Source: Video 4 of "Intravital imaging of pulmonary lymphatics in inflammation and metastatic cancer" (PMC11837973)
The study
The authors use a small suction-stabilised window to film collecting lymphatics and the tissue around pulmonary veins in the lungs of living, anaesthetised, mechanically ventilated mice, and study lymph flow and leukocytes there.

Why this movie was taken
It is part of a survey of cell types in lungs about 24 h after inflammation was induced with bacterial LPS given into the airways. Clips from different reporter mice seem to be shown in turn. The first is labelled "Dendritic cell reporter": cell membranes red (Rosa26-mTmG), Xcr1-Venus green (type 1 conventional dendritic cells), Itgax-mCherry magenta (most dendritic cells, also alveolar macrophages); scale bar 30 µm. The last is labelled "Neutrophil reporter" (MRP8-Cre:Rosa26-mTmG): membranes red, neutrophils green, blood plasma blue (in the paper, injected Evans blue); scale bar 50 µm. From the caption, a monocyte/macrophage clip (Csf1r-ECFP) probably lies between; its colours were not checked. Images are 2D scans, 7.7 or 30.3 frames per second in the methods; which applies here is not stated. Each clip appears to have its own clock, which need not start at zero.

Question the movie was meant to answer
Which of the labelled cell types, if any, are found inside the lung lymphatics after LPS, and how do they look and behave?

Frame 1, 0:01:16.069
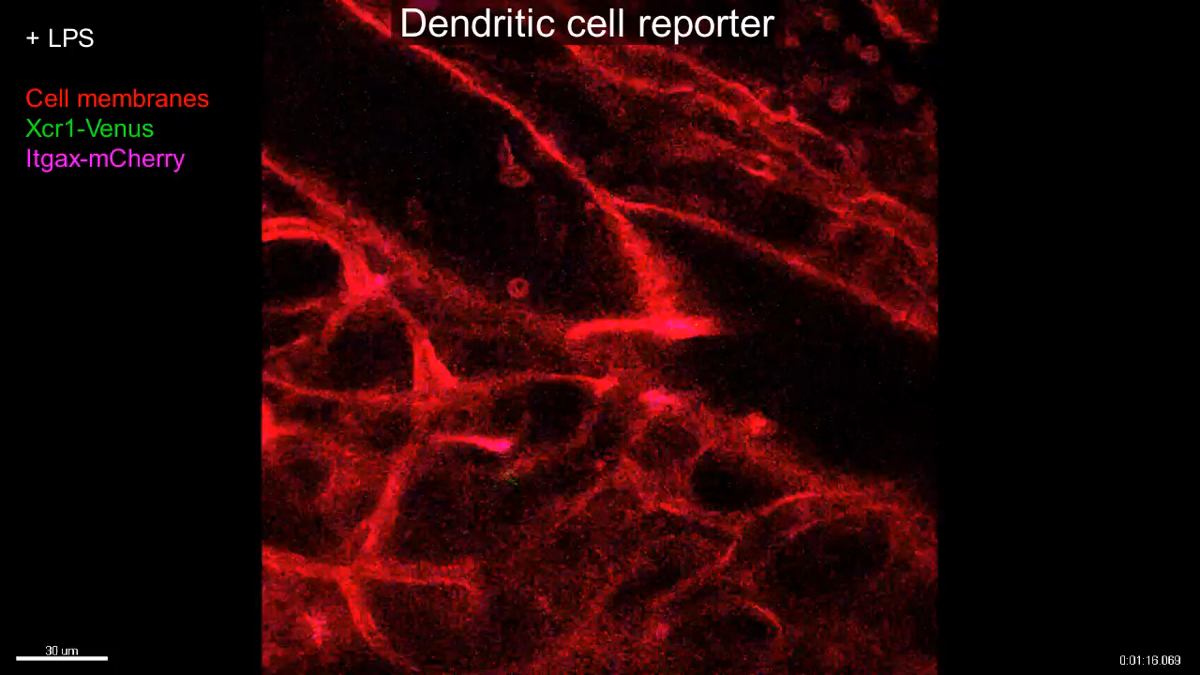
A collecting lymphatic drains fluid and immune cells from the lung toward lymph nodes, and paired valve leaflets keep that flow one-way. Here the vessel is probably the dark channel, roughly 50 µm wide, crossing the tissue beside thin-walled alveoli. The layered band on its other side is probably the pulmonary vein wall, with round cells beyond it that may be in blood. A membrane-rich funnel leaves the lymphatic wall and narrows into the lumen, as expected of a valve, with a dark sinus between it and the diverging wall. Its shape suggests flow from the broad, funnel-facing side toward the sinus, but one frame cannot show flow.

LPS activates alveolar macrophages and epithelium, recruits leukocytes and can mobilise dendritic cells toward lymph. The reporters test whether dendritic cells have entered this vessel.

At this moment the lumen holds only a few cells, all upstream of the valve if that reading is right. They are rounded, about 7–9 µm across, one with a pointed extension, and show membrane label without clear Xcr1-Venus or Itgax-mCherry, so they could be lymphocytes or other leukocytes. Itgax-mCherry spots lie mainly among the alveolar walls and along the vessel margin, fitting dendritic cells or alveolar macrophages. Another overlaps the bright valve bar, where strong membrane signal makes a cell hard to confirm. Xcr1-Venus is at most a faint speck in the alveolar tissue.

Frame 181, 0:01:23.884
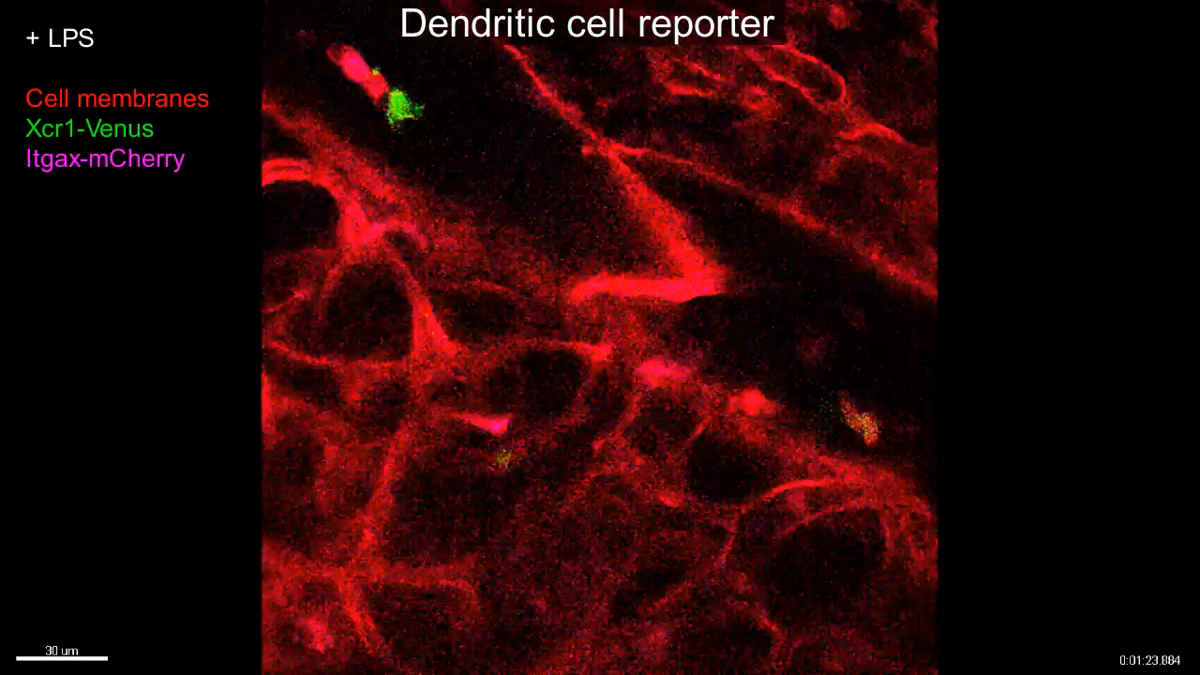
Lymph is now carrying dendritic cells through this vessel in pulses. Cells with Itgax-mCherry, then Xcr1-Venus, enter on the funnel-facing side and move to the valve, and a cell with mixed Venus and red signal now lies beyond it. This supports the flow direction suggested earlier.

The lung swings about 20 µm roughly 1.7 times a second, a plausible ventilator rate. The cells jump forward on one stroke of each swing, at up to about 250 µm/s, then stall or slip back on the return. Net progress is tens of µm per second, far faster than dendritic cells crawl (micrometres per minute), so flow carries them. The leaflet tips part in this plane as the forward stroke begins and meet again afterwards, which fits one opening per breath, though focus shifts could contribute. Itgax-mCherry cells among the alveolar walls stay in place.

Several cells travel as doublets or small groups: an Itgax-mCherry cell with an mCherry-negative partner, a Venus cell with a Venus-plus-red one, and a Venus cell with an elongated partner whose rear part carries weak Itgax-mCherry. They could be adherent, or just crowded by flow. Venus marks type 1 conventional dendritic cells, probably mobilised by LPS to carry antigen to lymph nodes.

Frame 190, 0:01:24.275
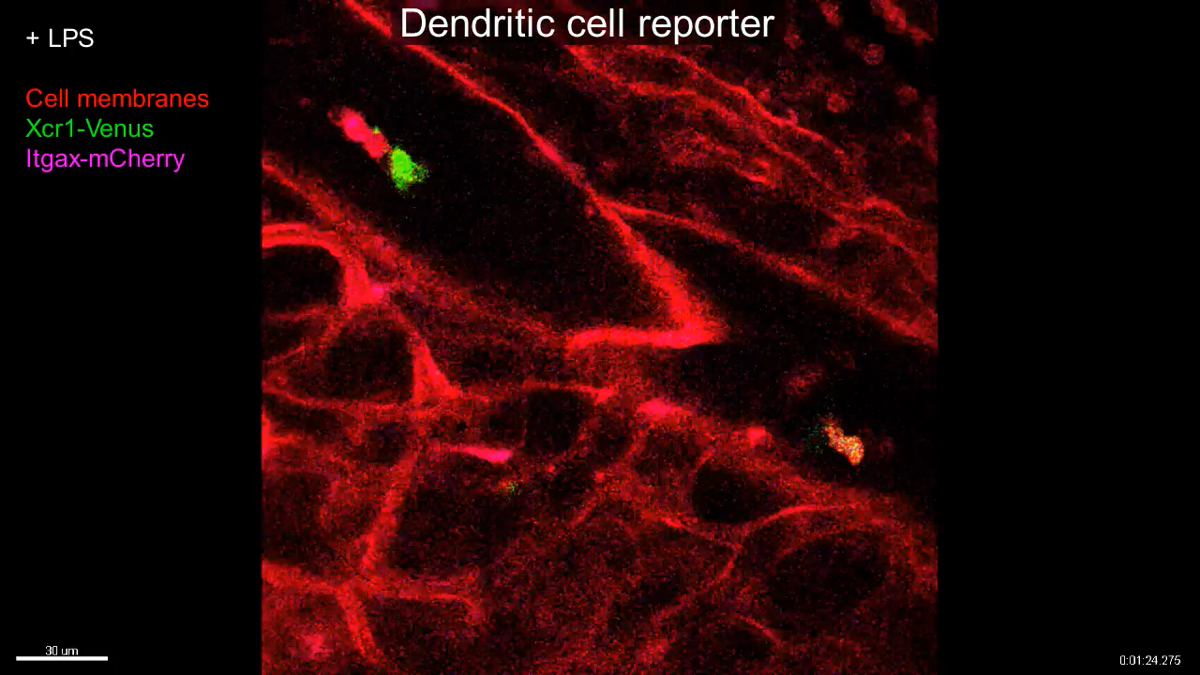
Lymph flow in this vessel has nearly stalled, at least for these 0.4 s. The Xcr1-Venus cell, the elongated cells behind it and the mixed-signal cell beyond the valve move mainly with the adjacent walls as the lung shifts. Relative to those walls they travel only a few µm, with no consistent direction. The type 1 dendritic cell is therefore held upstream of the valve by slack fluid, not crawling.

The tissue is on the return stroke of its breathing swing, the part of the cycle in which cells stalled before. Its upper part seems to shift more than the alveoli, but that mostly reflects the moment at which each line was scanned. Mouse intrapulmonary lymphatics lack smooth muscle except near the hilum (PMC3568125), so ventilation probably gives this flow its pulses and this looks like a pause between two of them. The valve keeps its shape, so closure cannot be shown.

The upstream group stays in contact and in the same order, but with little flow to separate it, this does not prove adhesion.

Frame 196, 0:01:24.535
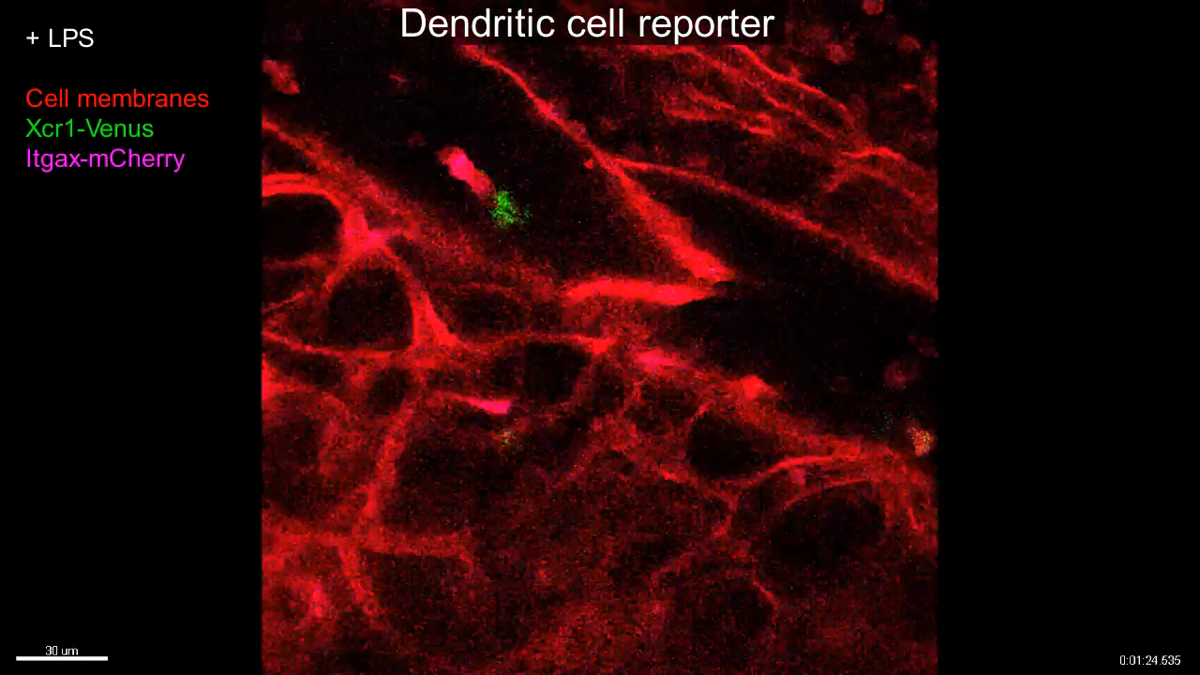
Lymph flow has restarted, so the stall was only a brief pause. The Xcr1-Venus dendritic cell moves about 40–45 µm toward the valve relative to the surrounding tissue in 0.26 s, mostly in the second half, when it reaches roughly 250 µm/s. Beyond the valve, the mixed-signal cell and a faint rounded cell also move downstream and near the edge of view. Matching motion on both sides suggests lymph is passing through the valve. The leaflet tip looks only slightly changed, so opening cannot be confirmed in this plane.

The tissue shifts by about 15 µm, mostly early, just before the cells move fastest. Breathing-related deformation probably squeezes or stretches the vessel and drives this pulse, though one pulse cannot prove the link.

The membrane-bright cells keep their order and spacing behind the Venus cell despite the acceleration. This modestly favours adhesion, though a shared streamline would look similar. The Venus cell's dimming probably reflects a shift out of focus.

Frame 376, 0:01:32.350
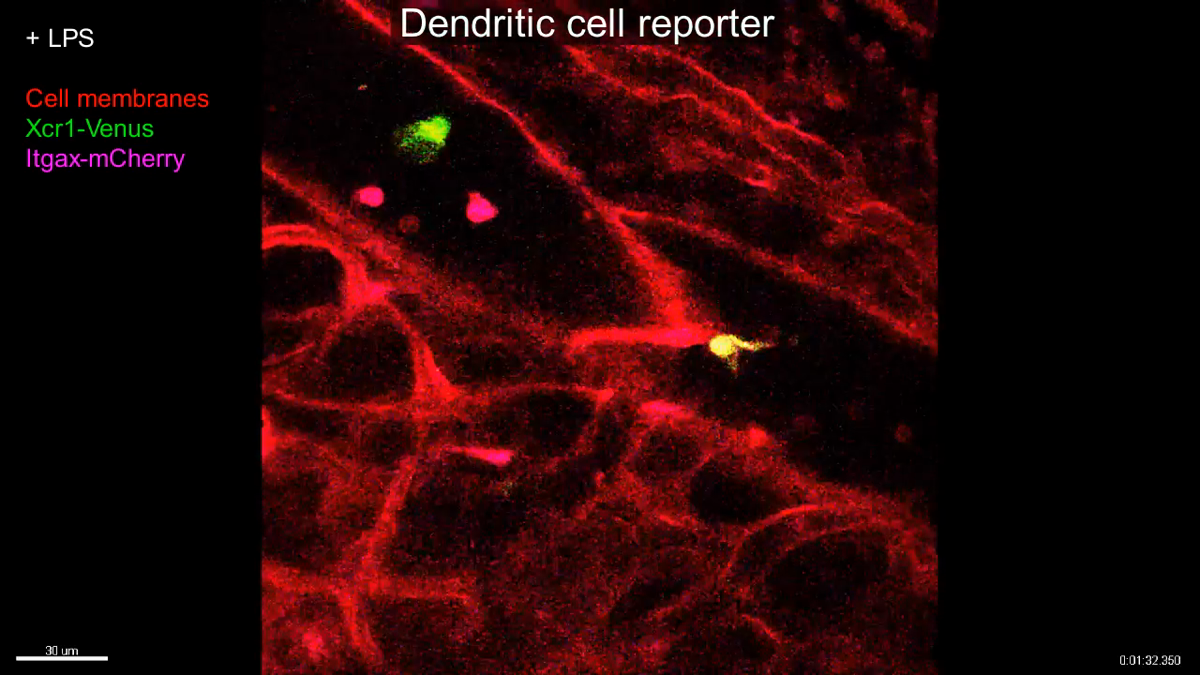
Lymph keeps delivering dendritic cells in breath-timed pulses, and the valve lets them through. The earlier Xcr1-Venus cell reaches the funnel's narrow end within about 1.0–1.6 s, then leaves view, probably downstream. It brightens again on the way, supporting a focus shift as the cause of its dimming. Its elongated partner still touches it, strengthening the case for adhesion. The partner's rear part carries weak Itgax-mCherry, well above the leaflet's level, so it may be another dendritic-lineage cell rather than a lymphocyte. Compact mCherry cells follow.

A forked cell with strong Venus plus red signal enters upstream near 0:01:30. It averages about 30 µm/s for 1.4 s, jumps forward and pauses inside the funnel. It then passes the leaflet tip in one 0.13 s step of about 60 µm, near 470 µm/s, and hardly moves afterwards. A narrow passage should speed lymph in just this way. Its extension points downstream, as a dendritic process trailing loosely in flow might, not as proof of crawling.

Another Venus cell and two compact Itgax-mCherry cells without clear Venus follow upstream; the latter may be other dendritic cells or macrophages. Itgax-mCherry cells in the alveolar tissue stay put.

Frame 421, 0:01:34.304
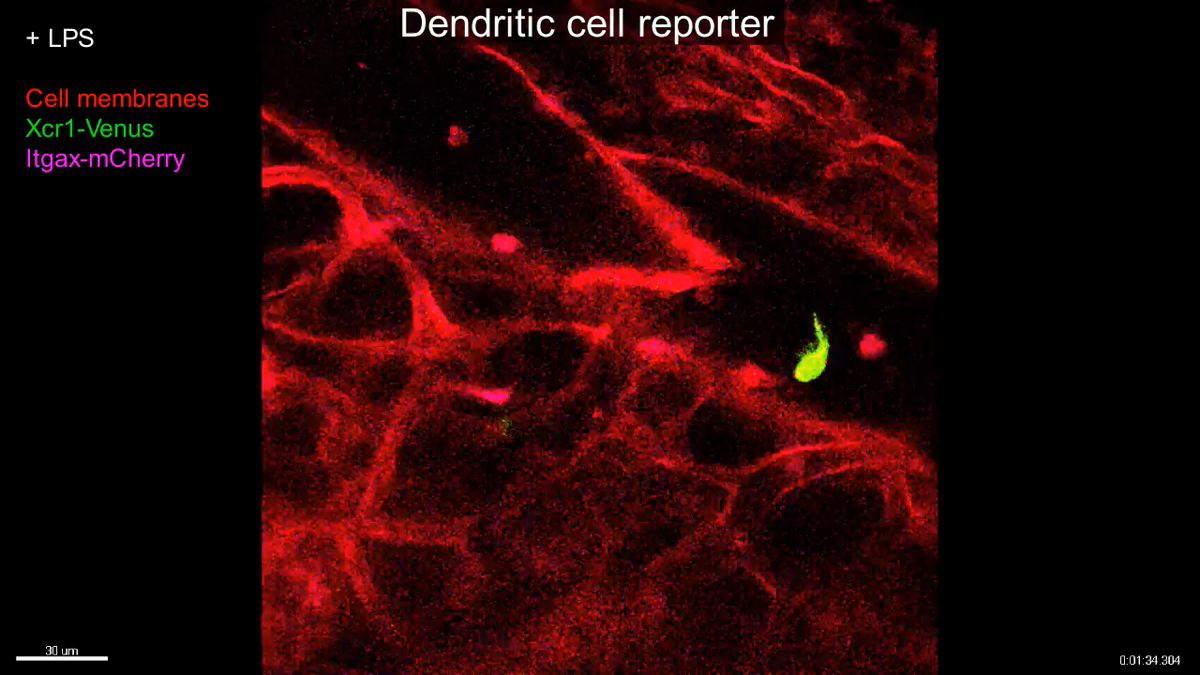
Lymph pulses carry more dendritic cells through the valve and then die away. At about 0:01:33.1 the Xcr1-Venus cell shoots some 65 µm down the funnel in one 0.13 s step, near 500 µm/s. It hangs at the leaflet tip for about a quarter of a second and slips through on the next stroke at roughly 260 µm/s. One Itgax-mCherry cell, if matched correctly, clears the valve in that first step. The forked Venus-plus-red cell leaves downstream, its outline changing as if tumbling.

Speed depends on position: the second Itgax-mCherry cell, beside the wall upstream, averages only about 30 µm/s, and the forked cell beyond the valve about 40 µm/s, though both jump on the same stroke. This fits wall drag and faster flow where the funnel narrows, though adhesion could also slow the wall cell.

For most of the last half second, cells on both sides move mainly with the tissue. No clear backflow appears, as expected of a one-way valve, but closure is not shown. Now in slack lymph, the Venus cell keeps a long process, fitting a dendritic cell carried passively.

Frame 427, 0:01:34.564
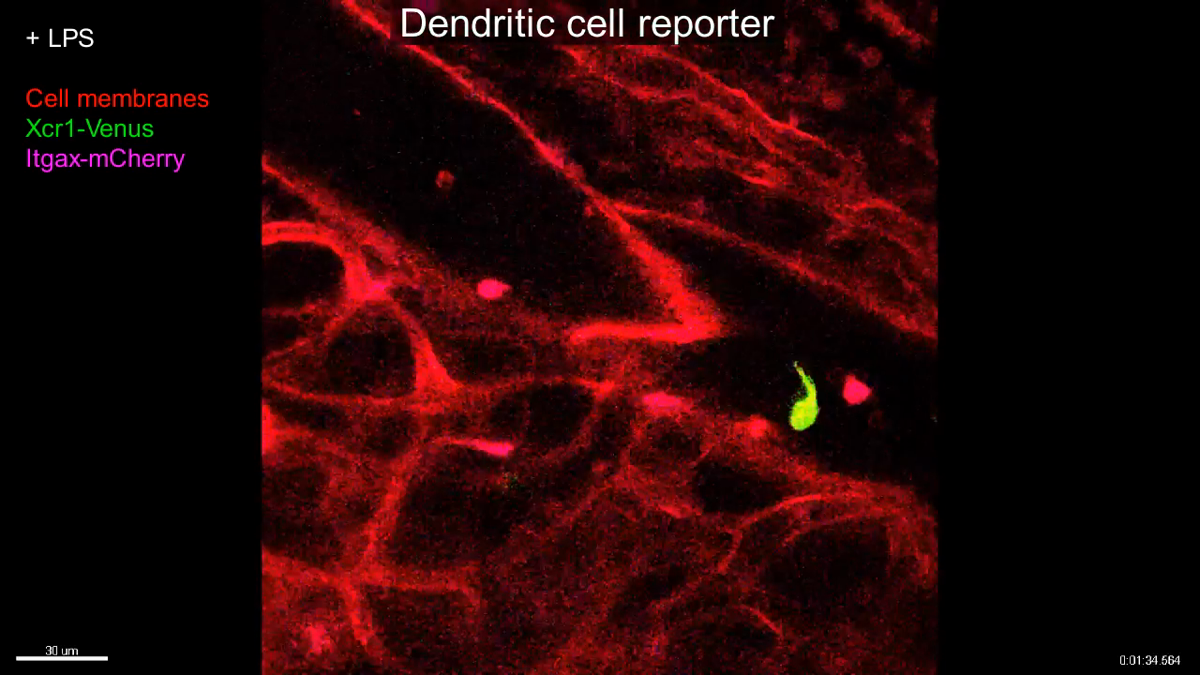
Forward lymph flow has stopped, and the fluid may now be slipping slightly backward. The tissue shifts by about 18 µm, mostly early, but cells in the lumen lag behind it. Relative to nearby tissue, the two cells upstream of the valve and the Xcr1-Venus and Itgax-mCherry cells beyond it end roughly 4–8 µm farther upstream. For the pair beyond the valve, most of this comes late, after the main tissue shift, so a brief reflux is plausible, though uneven lung deformation could also contribute.

The Venus cell's long process, extending toward mid-lumen, swings upstream more than its body near the wall. Reverse flow, fastest in mid-lumen, would turn a passive cell this way.

In other lymphatics, slight backflow helps bring valve leaflets together. Here the leaflet tip shifts a little upstream relative to its base, but a focus change could look the same. Neither dendritic-lineage cell returns through the valve, so the pulse's net delivery is kept.

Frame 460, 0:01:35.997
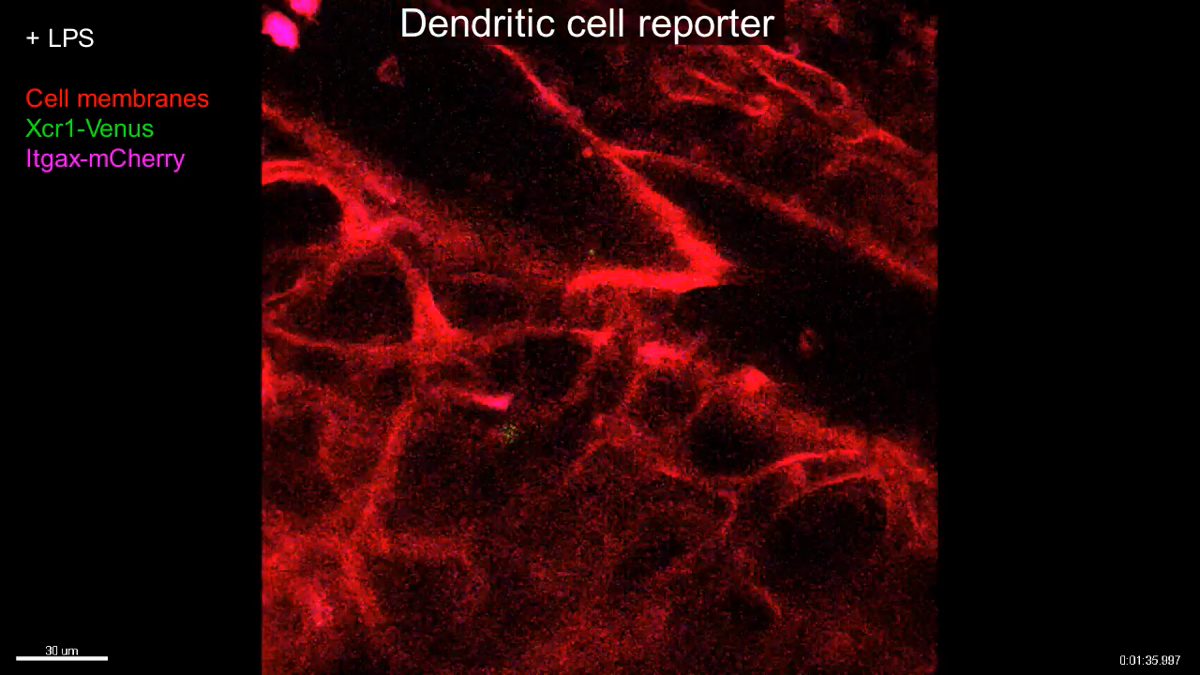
Lymph moves forward again in short pulses that stay in step with breathing. The tissue swings up to about 19 µm back and forth roughly twice a second, a plausible ventilator rate. A membrane-labelled cell upstream of the valve advances at about 150 µm/s on one tissue swing, slows and nearly stops, then apparently crosses at roughly 250 µm/s on the next matching swing. Beyond the valve, what is probably the same cell pauses, then advances about 12 µm on the third. Lung deformation therefore probably times the pulses. It need not supply all the drive: in another clip from this study, lymph in an LPS-treated lung kept flowing with the ventilator off.

The Xcr1-Venus dendritic cell and its Itgax-mCherry neighbour both leave downstream, the Venus cell more slowly beside the wall. Its process, previously tilted upstream, now swings downstream, as forward shear would turn a passive cell. The upstream mCherry cell is lost near the bright leaflet, so its crossing is uncertain. Two brighter Itgax-mCherry cells now enter upstream, so delivery continues.

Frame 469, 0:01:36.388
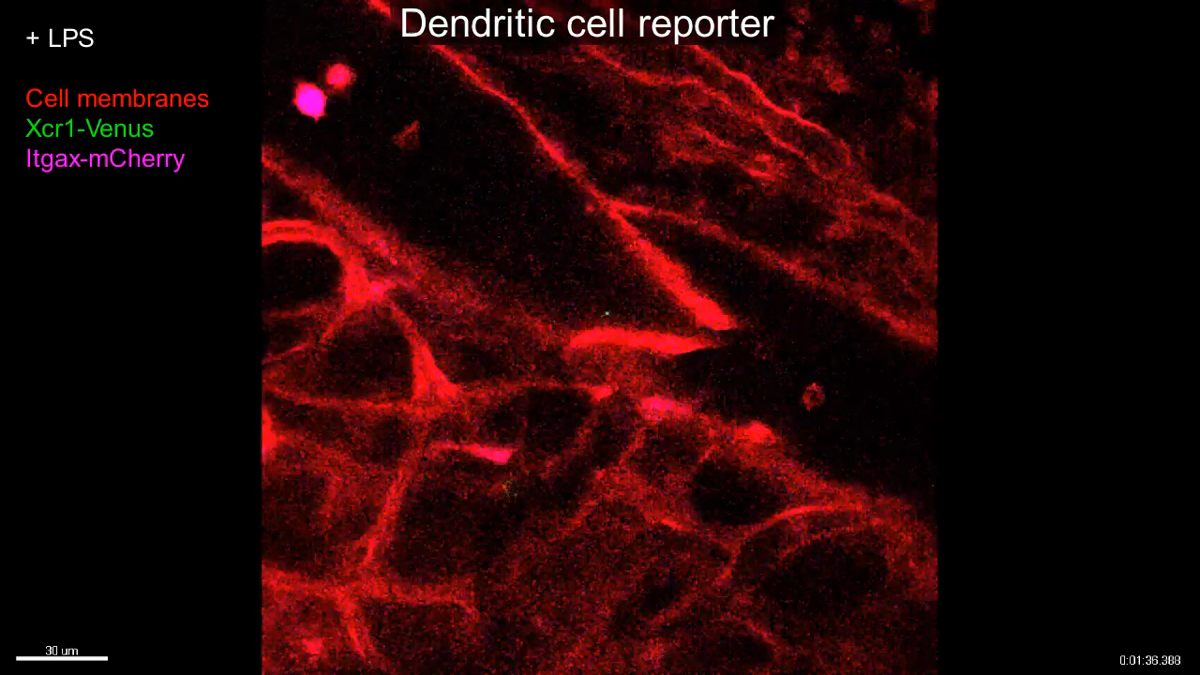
The lymphatic valve opens again in this plane, as it does at this point of the breathing cycle, just as forward flow returns. For the first 0.26 s the two leaflets meet at their tips, and the upstream membrane-labelled cell slips back about 10 µm relative to nearby tissue. The Itgax-mCherry pair behind it drifts back less. In the last 0.13 s all three reverse and move toward the valve at roughly 110–170 µm/s, while a narrow dark gap parts the leaflet tips. Higher pressure upstream probably pushes the leaflets apart. A focus shift could mimic the gap, but it comes back at the same breathing phase as forward flow. In an untreated lung filmed in the same study, the leaflets also part and meet with ventilation and hold still when the ventilator is off.

The cell beyond the valve advances about 7 µm, slips back nearly as far, then hardly moves, so it may sit in slow fluid off the opening jet. Most of the 18–20 µm tissue shift precedes the surge, which fits breathing-timed flow. The mCherry pair stays close despite the acceleration, hinting at adhesion.

